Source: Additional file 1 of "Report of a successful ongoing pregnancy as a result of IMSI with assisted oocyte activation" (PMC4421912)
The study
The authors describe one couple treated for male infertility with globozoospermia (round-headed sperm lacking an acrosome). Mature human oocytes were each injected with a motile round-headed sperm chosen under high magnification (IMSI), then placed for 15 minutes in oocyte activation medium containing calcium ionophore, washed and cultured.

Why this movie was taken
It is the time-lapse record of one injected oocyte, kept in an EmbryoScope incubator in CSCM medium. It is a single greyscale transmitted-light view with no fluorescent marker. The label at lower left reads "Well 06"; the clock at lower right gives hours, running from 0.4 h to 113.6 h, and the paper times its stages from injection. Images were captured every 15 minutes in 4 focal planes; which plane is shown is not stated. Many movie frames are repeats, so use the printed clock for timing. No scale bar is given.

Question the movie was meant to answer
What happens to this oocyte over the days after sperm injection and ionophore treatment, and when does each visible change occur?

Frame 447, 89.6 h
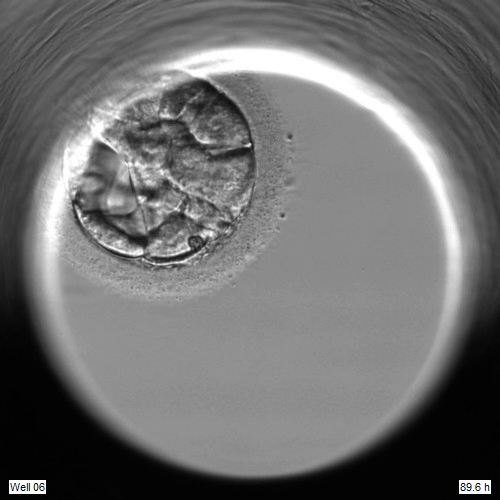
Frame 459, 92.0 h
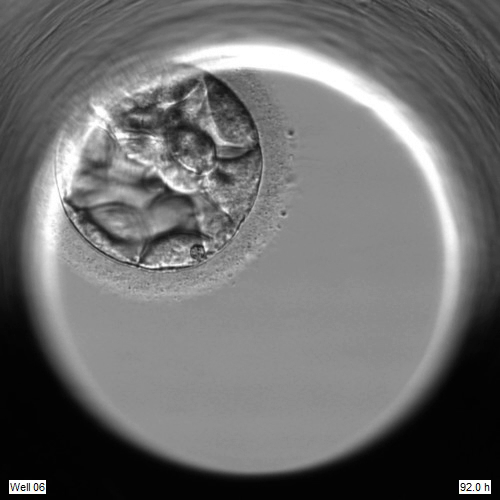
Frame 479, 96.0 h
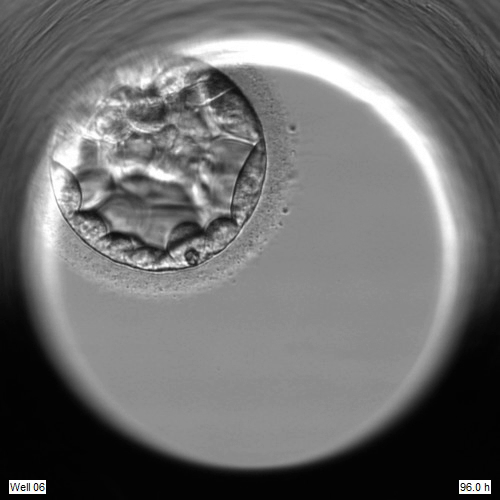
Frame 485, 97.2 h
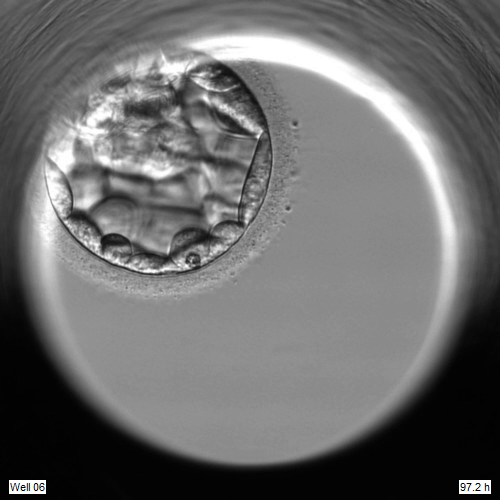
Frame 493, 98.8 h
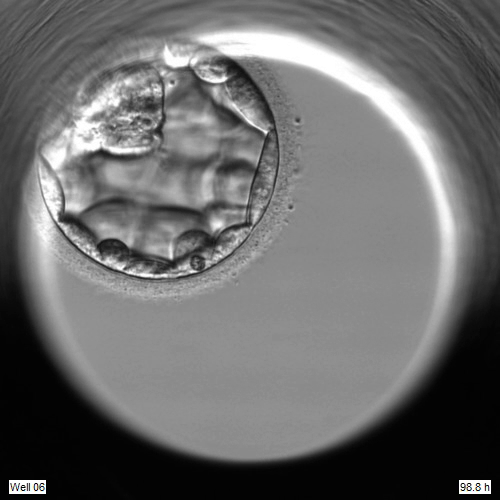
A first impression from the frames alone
The cell mass and cavity change their relative positions after cavitation starts, without matching movement of a landmark. Seen: the first cavity opens on the left/lower-left at 87.4-89.6 h, and the remaining cells fill the right and top. By 96.0 h they lie at the top. By 98.8 h the inner cell mass candidate is a clump at the upper left and fluid occupies the right side. The small dark body in the lower wall keeps nearly the same bearing from 89.6 to 98.8 h, so simple rotation in the image plane is unlikely. Known: in mouse, cavity position helps define the embryonic-abembryonic axis. Inference: the first opening may not fix the axis in this embryo. Fluid may advance along the right flank by peeling weaker contacts, so the inner cell mass ends up where adhesion is strongest rather than opposite the first gap.

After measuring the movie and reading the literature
Human blastocyst cavity ends far from first opening
In one human embryo the first fluid space opened at the left, but over about ten hours, with a brief partial collapse midway, the fluid spread round so that in the filmed plane the inner clump of cells ended about 115 degrees from where that opening would predict, while the outer wall as a whole did not turn.

What could not be tested comes first: only one of four focal planes is shown, there is no fate or adhesion marker, and this is 1 of 1 embryo. Everything below is in the filmed plane.

When a human embryo starts to hollow out, the first fluid space might be expected to lie opposite the future inner cell mass. Here it did not. The space opened on the left and lower left at 87.4-89.6 h while cells filled the top and right. The bearing of the smooth, fluid-like area moved from about -165 deg at 89.8 h to -120 at 92.8, -75 at 97.4 and -46 at 100.6 h. The inner clump finished near 134 deg, about 115 deg from the point opposite the opening. The early value comes from a small cavity and the late one largely from the shape left by the clump.

The outer wall did not turn with it. Two of two landmarks, 75 deg apart, stayed within 10 deg. The rim over a 185 deg arc turned only 1.5 deg, where an injected 20 deg turn was recovered in full. The wall was not perfectly still: single segments shifted by up to 14.5 deg and two of five strong rim lines ended at about 93-94 h. The dark body may also be debris under the zona, so the junction and rim are the firmer references.

That moment was a partial collapse the first reader missed. From 93.0 to 94.2 h outline area fell about 10% and the smooth fraction from about 0.3 to 0.05; a large lower-right cell changed abruptly and the wall wrinkled off the zona. The left sector turned from fluid to cells at the same time. Because the bearing drifted before and after, I take the collapse as a contributor.

My inference is that part of the early cell-filled side was future thin wall, spread out as fluid advanced along the right flank, while inner cells gathered upper-left. Support for peeling is thin: of 28 patches followed at 95.0-98.6 h, 11 passed the round-trip check; two at the mass edge moved up-left and one nearer the wall moved the other way. The reader's adhesion idea is untested. An inner clump already upper-left but out of focus remains possible at about one in four.

The paper says only that development was normal. Its three figures were viewed; Figure 2 brackets the change without comment. The nearest paper opened reviews mouse work in which many small lumens coarsen and mechanics sets the final site. Human blastocyst collapse is known. What is left as new is the wall-referenced swing in one human embryo: a new case of a known kind. The unshown focal planes would settle it.

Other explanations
1. Collapse and re-expansion re-set the arrangement (contributor about 50%, sole cause about 15%). For: at 93.0-93.4 h a large cell changed abruptly, the left sector lost its fluid, rim lines ended. Against as sole cause: bearing drifted for 3 h before and 6 h after.
2. Projection: the ICM was upper-left from the start, above or below the plane (about 25-30%). For: one unstated plane, blurred mass edge at 95-97 h then sharp from 98 h, glare upper-left. Against: left-sector fluid was replaced by cells and right-edge patches moved up to 40 px. Not excluded.
3. Rotation in the plane (under 2%): rim turned 1.5 deg, with the 20 deg control recovered.
4. Rigid roll about an axis in the plane (about 5%): two rim landmarks 75 deg apart and three rim lines persisted. Inner cells sliding inside a fixed shell is not excluded.
5. Stage drift: <=0.4 px to 98.2 h; excluded as the cause.
Contributions overlap, so figures do not sum to 100%.

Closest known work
Nearest opened: PMC9860129 (passages), a review: in mouse, dispersed microlumens coarsen and contractility (Dumortier 2019) positions the blastocoel; zona-shape models also exist. Same: final cavity site need not be a first gap. Different: mouse microlumens, not a large visible cavity followed for 10 h against the wall.
PMC6912163 (opened, passages): mouse lumen has a multipoint origin and pockets coalesce to form the abembryonic pole; no angle against a wall landmark in the passages read.
PMC8445475 (opened, passages): theory, pumping can bias final lumen position.
PMC3088645 (opened, passages): model, blastocoel pushes ICM to one end, whole mass may rotate; here the rim did not.
PMC10546075 (opened, passages): human blastocyst collapse is known; weak contraction there is <20% volume loss. It cites Togashi 2015 (PMC4491087, mouse, aberrant ICM behaviour and collapses), possibly closest on ICM movement, but not openable: title only.
PMC10366360 (opened, passages): ICM-to-wall strings form early in cavitation; no axis shift in the passages.
PMC7571684 (opened): human time-lapse with refractile bodies as markers; no match for cavity or rotation terms.
PMC5383253 (opened, passages): mouse hatching, collapse and ICM form.
Left as new: only the landmark-referenced swing in one human embryo.

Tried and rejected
Texture threshold 2.6 was too low and crashed; repeated at 4, 5, 5.5, 6.5. Patch tracking at 89.8-93.0 h failed for 18 of 20 patches, so no flow is claimed there. In-plane rotation, tested by 2 landmarks and by rim correlation with an injected control, was rejected. Drift and duplicated frames rejected as causes. An inner mass stationary throughout is disfavoured by the accepted right-edge patches. All 10 searches used; none gave a matching human report, but they cover only open papers' titles and abstracts (a check for mouse lumens).

